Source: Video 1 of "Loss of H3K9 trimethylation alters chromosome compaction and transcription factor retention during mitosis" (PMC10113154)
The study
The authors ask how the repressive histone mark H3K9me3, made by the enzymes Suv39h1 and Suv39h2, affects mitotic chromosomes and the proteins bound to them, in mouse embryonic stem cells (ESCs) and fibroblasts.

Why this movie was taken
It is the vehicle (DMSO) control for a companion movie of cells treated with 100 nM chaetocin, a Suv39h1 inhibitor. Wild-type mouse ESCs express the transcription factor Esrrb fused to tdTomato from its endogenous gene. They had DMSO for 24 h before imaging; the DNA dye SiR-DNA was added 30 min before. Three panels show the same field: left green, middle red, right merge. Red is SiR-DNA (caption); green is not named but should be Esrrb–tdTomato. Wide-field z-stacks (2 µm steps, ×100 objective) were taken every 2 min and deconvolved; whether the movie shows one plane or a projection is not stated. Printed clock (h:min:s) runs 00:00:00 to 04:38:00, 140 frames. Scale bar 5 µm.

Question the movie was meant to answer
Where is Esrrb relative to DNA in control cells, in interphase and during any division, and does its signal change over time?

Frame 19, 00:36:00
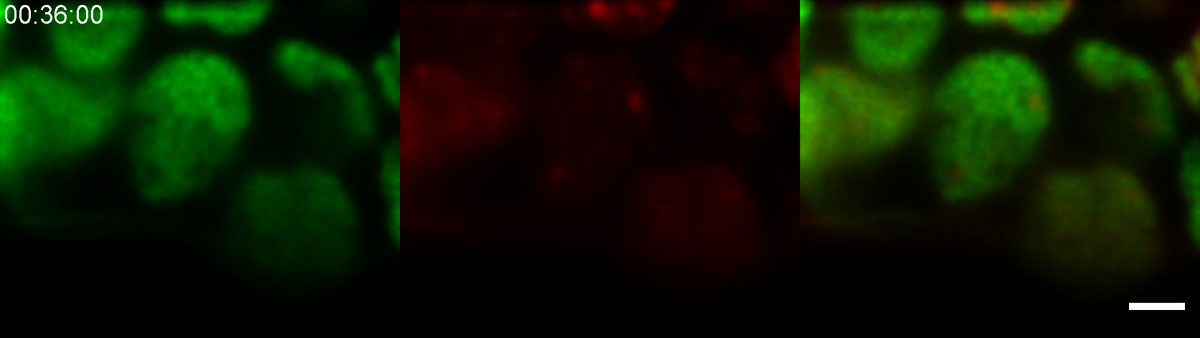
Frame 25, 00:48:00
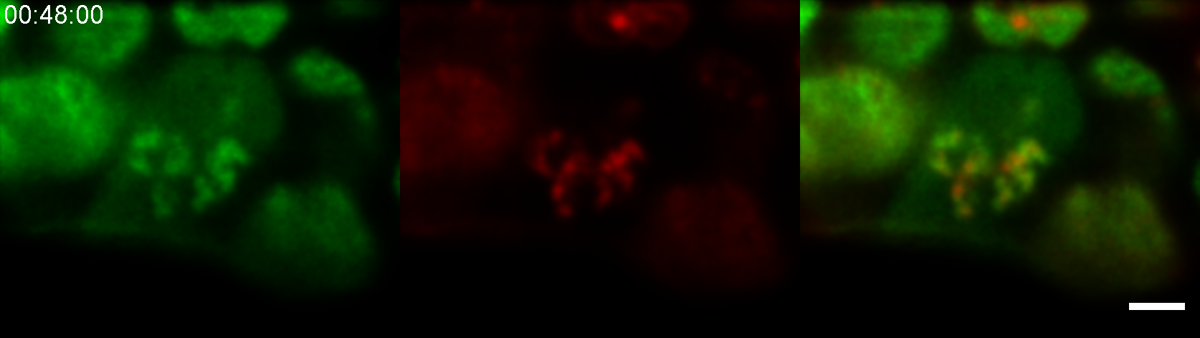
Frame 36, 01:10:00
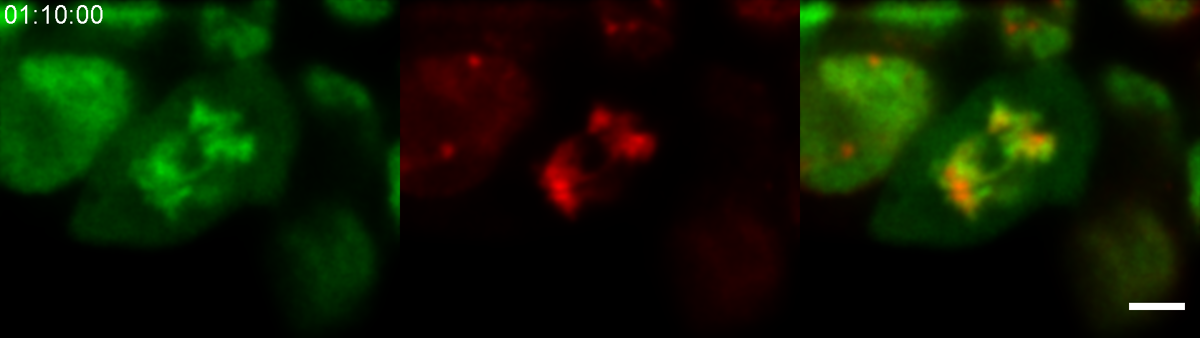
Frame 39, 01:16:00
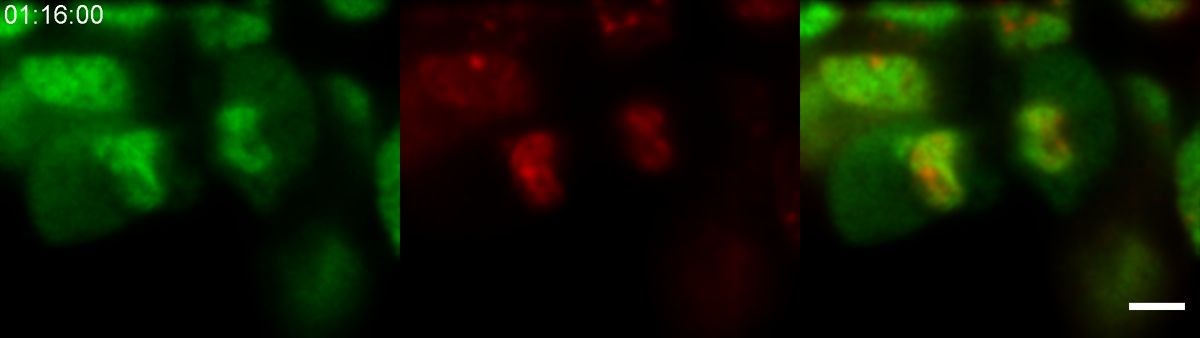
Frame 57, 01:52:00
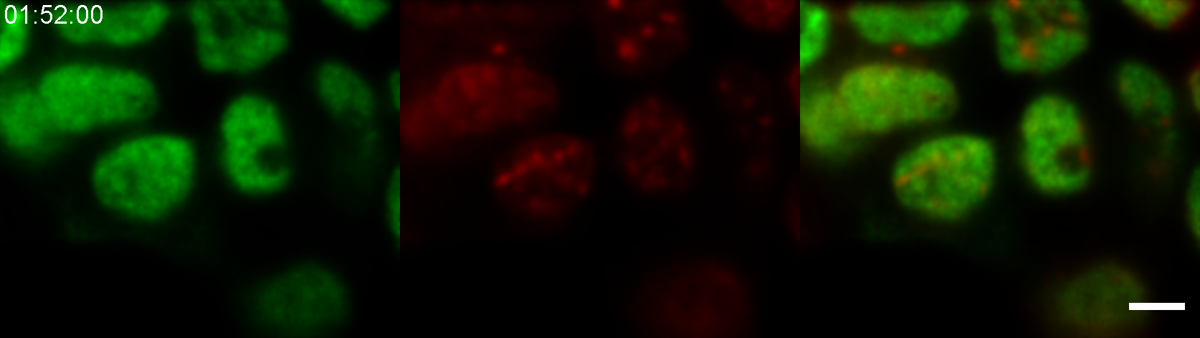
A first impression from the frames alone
Esrrb is unevenly retained on mitotic chromosomes and sparse in SiR-DNA-rich patches that lie inward on the plate and then lead poleward. Seen: from prometaphase on, some chromosome regions are SiR-DNA-rich with relatively little Esrrb, while others stay Esrrb-rich. On the edge-on plate (frames 28, 32) the outer ends are Esrrb-rich and the inner segments SiR-DNA-rich. In anaphase (frame 36) the patches lead toward opposite poles in the two sets, so a channel shift cannot explain them. Established: mouse chromosomes are acrocentric or telocentric, so centromere ends lead and arms trail or splay outward. Inference: the patches are pericentromeric satellite blocks, so bookmarking would be mainly an arm property in control cells. This matters because Suv39h-dependent H3K9me3 sits on these satellites, and the chaetocin cells could show Esrrb spreading into them. AT preference of the dye could exaggerate the contrast.

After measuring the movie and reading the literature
Esrrb does not match dye-bright chromosome patches
In the one control stem cell that divides in this movie, the inner chromosome patches bright with DNA dye carry about 63% of the Esrrb seen at the plate tips, but no neutral DNA label or centromere marker shows whether this is real Esrrb loss or the dye's preference for repeat DNA.

The claim needs three tests that these files cannot give: a base-neutral DNA label, a centromere or satellite marker, and more divisions. What follows rests on one control division.

In that cell the unevenness is real. On the edge-on plate (frames 27-33), among the brightest SiR pixels, inner chromatin has less Esrrb than the tips in 13 of 13 measurable half-plates, median ratio 0.63, while SiR is higher inward in 12 of 13. Both tips are affected and the pattern recurs over seven frames, so a lateral shift does not explain it; blur has no effect. In anaphase, SiR leads Esrrb toward the pole in 12 of 12 set-frames (frames 35-40), by 1.3-4.4 px on the left and 0.15-3.7 px on the right, 56 px being 5 um. Simulated haze gives almost no lead.

Several results limit this. A 3 px shift reverses one set in frames 38 and 39, the right-hand lead is weak, a short lag between channels could give up to about 1.5 px, and axial colour offset is untested. 'Sparse' overstates it: Esrrb rises with SiR across the plate (r about 0.5-0.7), and most SiR peaks are not Esrrb holes.

Inward on the plate and poleward in anaphase is where telocentric mouse chromosomes carry pericentromeres, so that identity is likely but inferred. That bookmarking is mainly an arm property is not supported. SiR-DNA is a Hoechst derivative, expected to favour AT-rich satellites. In interphase, SiR-bright spots are 2.2 times brighter than their surroundings while Esrrb is flat, a ratio near one half, as on the plate (0.52). Dye preference and compaction may therefore produce most of the contrast; the absolute fall in Esrrb leaves a modest true depletion possible.

The chaetocin movie, also one division, does not settle the matter. Its plate looks similar by eye and one anaphase set leads poleward by 1-2.5 px, but 5 of 8 half-plate centroids went the other way, with masks contaminated by neighbours. Whether H3K9me3 matters is untested.

The nearest known result is in the source paper. Fig. 4d prints what looks like this metaphase but plots only means. Fig. 6b already shows Esrrb flat on chromosome 19 while DAPI rises to the centromere, although chromosome X peaks there; Fig. 6a shows Esrrb foci at DAPI-bright sites. The text says both chromatin types are labelled. What remains new is the live mismatch in one cell and its contrast with the fixed foci; the passages read in other papers make no such comparison.

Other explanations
1) True partial depletion of Esrrb on satellites (arm bias). For: inner/outer Esrrb 0.63 at equal or higher SiR. Against: no neutral label; Esrrb is not a local hole at SiR peaks; source Fig. 6a shows Esrrb-tdTomato foci at DAPI-bright sites, Fig. 6b chr X peaks near the centromere, and the text says pericentromeric domains are labelled. About 20%.
2) Optical or timing mismatch (axial chromatic offset, sequential channels). For: if one plane is shown, z-steps are 2 um; sets separate about 12 px per 2 min, so a 10-30 s lag gives up to about 1.5 px per set, enough for the weak right-hand values; a shift flips single sets in frames 38 and 39. Against: plate pattern recurs over seven frames; lead persists in frames 40-44 when separation has stalled, though nuclei are re-forming by then. Axial offset not tested. About 15% as main cause.
3) Blur or haze: tested, not supported. Below 5%.
4) H3K9me3-dependent exclusion, with Esrrb spreading under chaetocin: untested. 1 control versus 1 chaetocin division; the latter looks similar by eye but its plate numbers are mixed.

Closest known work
NEAREST, opened: PMC10113154 (source), same cells. Same: Fig. 6b chr 19 already plots Esrrb not following DAPI toward the centromere. Differs: concludes that heterochromatin is labelled, from fixed or isolated chromosomes; no live axis analysis. Left as new: only the live, time-resolved mismatch, in one cell.
PMC10948359 (opened in passages): live Esrrb-TdTomato coats mitotic chromosomes; coating disrupted by formaldehyde alone; no arm/centromere comparison in passages read.
PMC6353955 (opened in passages): 501 factors, Esrrb intermediate in mitotic binding; factors differ in Hoechst-dense H3K9me3 regions in interphase; no mitotic arm/centromere map in passages read.
PMC4863740 (opened in passages): forced Nanog, not Esrrb, remodels pericentromeric heterochromatin; not mitosis.
PMC6844645 (opened in passages): CTCF bookmarking; no Esrrb map in those passages.
PMC4600740 (opened, one introductory passage): SiR-Hoechst; AT preference here is established knowledge, not read there.
PMC5156526 (abstract only): many factors coat mitotic chromosomes live.

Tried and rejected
Lateral shift, red blur and synthetic haze as the main cause. Phase-correlation registration gave near zero in frames 24 and 60 but 3.4-4.2 px in x in frames 90-135; unexplained, after the division, not used as a correction. Half-plate masks of a check in frames 27, 30, 32 were incomplete. A check frames 28 and 33 included neighbours (values 11.1 and -8.9 px) and were dropped; frame 33 right was therefore a negative value set aside. Chaetocin plate centroids went against the reading in 5 of 8 half-plates, with contaminated masks. SiR peaks as Esrrb holes: rejected. A check ratio map is not background-subtracted, viewing only.

